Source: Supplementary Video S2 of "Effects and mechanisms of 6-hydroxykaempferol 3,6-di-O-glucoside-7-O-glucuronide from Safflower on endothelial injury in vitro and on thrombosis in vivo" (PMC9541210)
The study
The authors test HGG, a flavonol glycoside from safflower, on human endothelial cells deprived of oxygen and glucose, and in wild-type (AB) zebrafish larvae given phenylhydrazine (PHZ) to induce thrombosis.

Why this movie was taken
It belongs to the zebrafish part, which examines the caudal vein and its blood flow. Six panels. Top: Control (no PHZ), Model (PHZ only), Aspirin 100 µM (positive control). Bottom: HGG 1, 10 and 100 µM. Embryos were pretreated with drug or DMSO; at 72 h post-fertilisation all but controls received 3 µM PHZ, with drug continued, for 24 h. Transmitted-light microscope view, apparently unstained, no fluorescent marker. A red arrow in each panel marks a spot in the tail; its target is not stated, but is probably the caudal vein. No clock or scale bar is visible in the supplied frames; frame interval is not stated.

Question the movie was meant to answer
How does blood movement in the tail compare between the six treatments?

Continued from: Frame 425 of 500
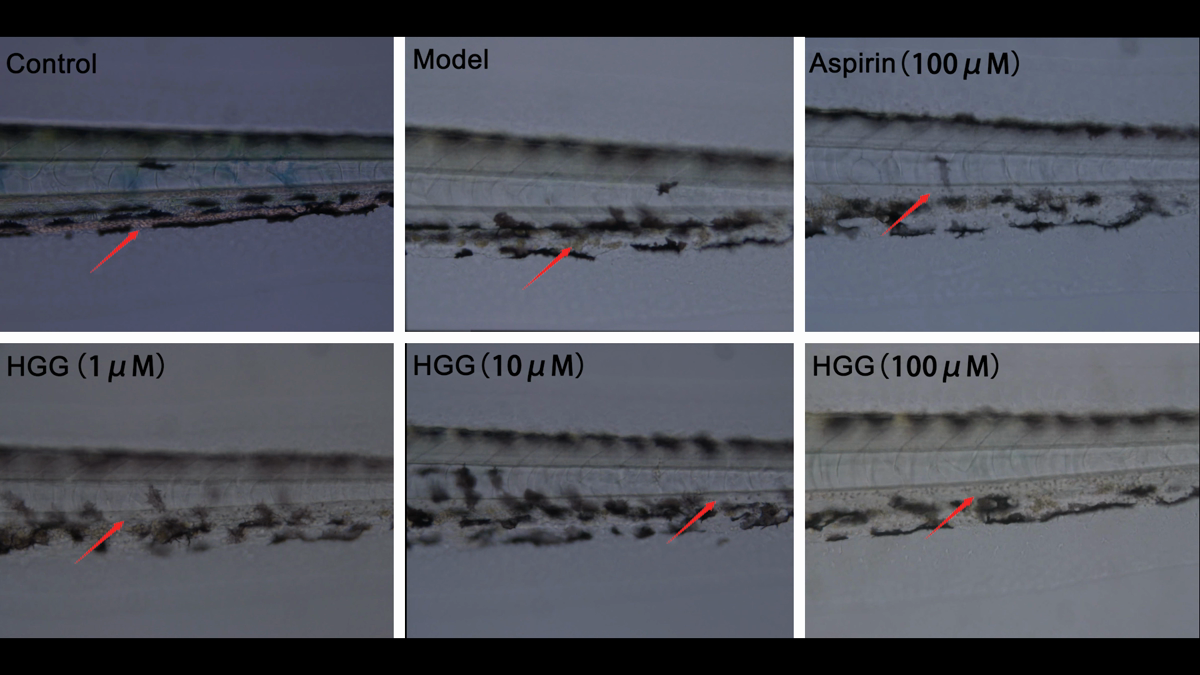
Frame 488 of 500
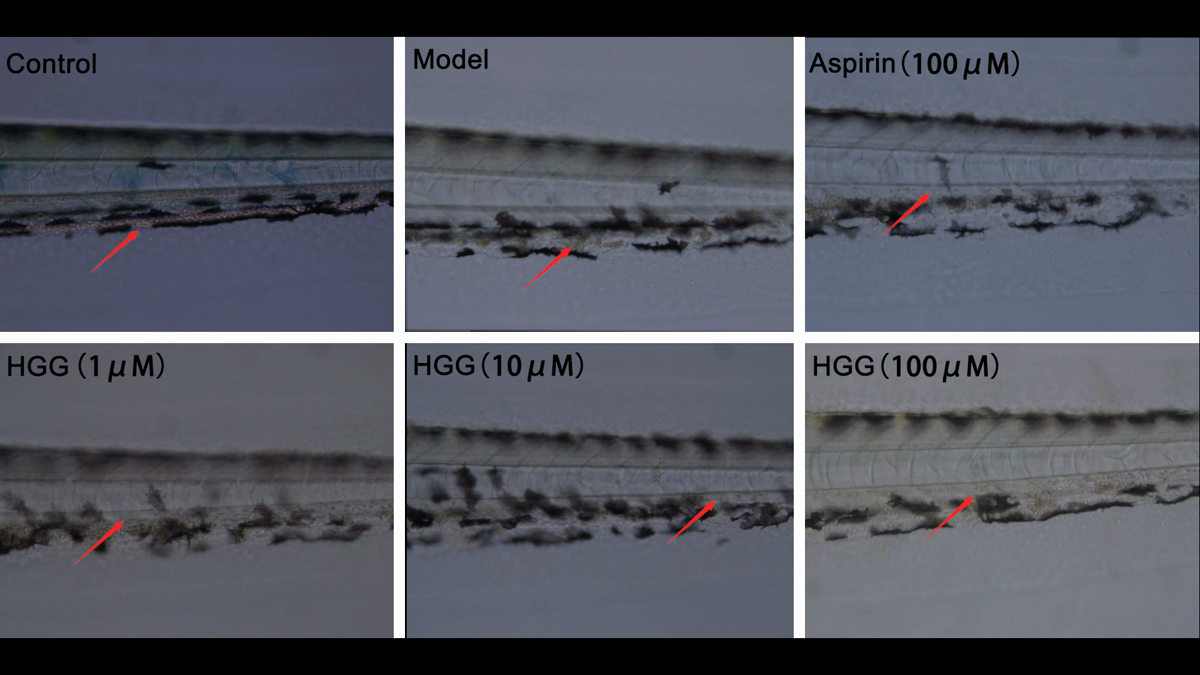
Flow persists in the 100 µM HGG larva through a change in how its red cells look. Between frames 470 and 480 its vacuolated notochord cells become crisp, and many cells beneath the notochord and in the yellowish ventral patch turn from dark dots to pale rounded outlines. This is a focus shift, because it happens across separate tissues together. Unstained red cells act as small lenses and can look dark or bright on either side of focus, so fading dark grains do not mean that blood has slowed or left the artery. Cells keep moving tailward there.

The control, aspirin, 1 µM and 10 µM HGG larvae also keep their arterial flow. In the aspirin and 1 µM larvae the cells remain widely spaced, unlike the control's dense venous stream.

The PHZ-only larva shifts very slightly as a whole near the end of the interval, moving all its pigment edges together. No cell moves independently within its artery position or near its arrow, so this is not renewed circulation.

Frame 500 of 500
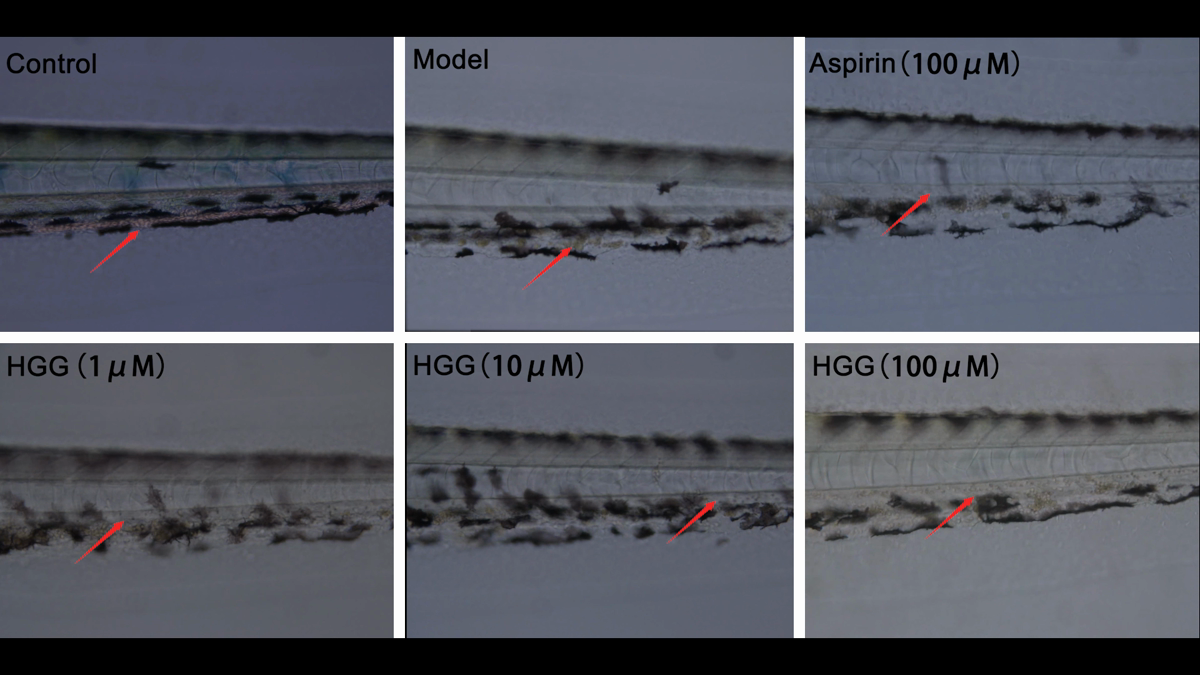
The recording ends with blood still moving in five larvae and no visible circulation in the PHZ-only tail. The control sends dense blood tailward in its artery and headward through its haemoglobin-tinted vein. In the aspirin and 1 µM HGG larvae, sparse cells still run tailward. In the 100 µM larva the arterial cells now appear largely as pale outlines and continue to change position beneath the sharp notochord; the 10 µM larva's arterial grain is also still replaced.

The PHZ-only larva keeps its yellowish-brown clumps and has no comparable venous band or moving stream. That contrast fits stopped circulation, loss of most red cells from these vessels, or both, and each is a plausible result of PHZ's oxidative injury.

The treated larvae keep patchy ventral tissue although their arteries flow, so that texture alone is a poor measure of thrombosis. Presence of flow fits protection by aspirin and HGG, but one larva per treatment cannot establish its extent or rank the doses.

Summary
In a zebrafish larva about four days old, the heart pumps red cells tailward through the caudal artery beneath the notochord, and they return through the more ventral caudal vein. PHZ is known to oxidise haemoglobin and destroy red cells (PMC6599434), and the study uses it to induce thrombosis. Most of that injury probably preceded the recording, so the movie samples its outcome.

From frame 1 to 500 (real times unknown), the control carried dense blood tailward in the artery and headward in a haemoglobin-tinted vein, with surges about every 14 frames. Aspirin and all three HGG larvae also had moving arterial blood. The PHZ-only larva showed no moving red cell in the visible tail, and its yellowish clumps near the arrow stayed fixed. No clot visibly formed or left. Focus changes altered the PHZ-only larva early, the aspirin larva around frame 330, and the 100 µM HGG larva between frames 470 and 480, without starting or stopping flow.

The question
Blood movement differs clearly: it is present in the control, aspirin and 1, 10 and 100 µM HGG larvae, and not detected in the PHZ-only larva. Arterial flow runs tailward in all five flowing larvae. In the 10 µM larva cells move so far between images that the direction is less certain. Headward return is clearest in the control and visible in parts of the ventral tail in the aspirin and 100 µM larvae; it remains less certain at 1 and 10 µM.

The aspirin and 1 µM arteries carry well-separated cells, whereas the 100 µM artery looks more crowded. The treated larvae do not regain the control's continuous tinted vein. These results fit preserved flow, but one larva per treatment, unequal focus and tail level, possible unequal playback and an unknown frame interval prevent ranking the doses or giving speeds in real units.

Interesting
First, thin blood and stopped blood are separable here. The aspirin and 1 µM HGG larvae have sparse cells that still flow, so PHZ could cause anaemia without blocking every vessel. Confidence is moderate for sparse flow and low for its cause. Counts of labelled red cells, o-Dianisidine staining and labelled thrombocytes would test this.

Second, the PHZ-only tail may have lost flow although the heart still beats: the companion heart recording shows rhythmic contraction in its PHZ-only larva. That argues against general cardiac arrest, but it may be another animal, and a weak output or a blockage outside the view remains possible. Confidence is moderate for absent tail flow and low for its cause. Imaging heart and tail of the same larva, with endothelium and thrombocytes labelled, would test it.

Third, the fixed yellowish-brown ventral patches occur beside moving blood in treated larvae. They may be pigment or blood-forming tissue rather than clots, though held red cells are not excluded. Confidence is moderate that such patches alone do not show stopped flow, and low for their identity. Pigment-free larvae with red-cell and blood-progenitor reporters would test it.

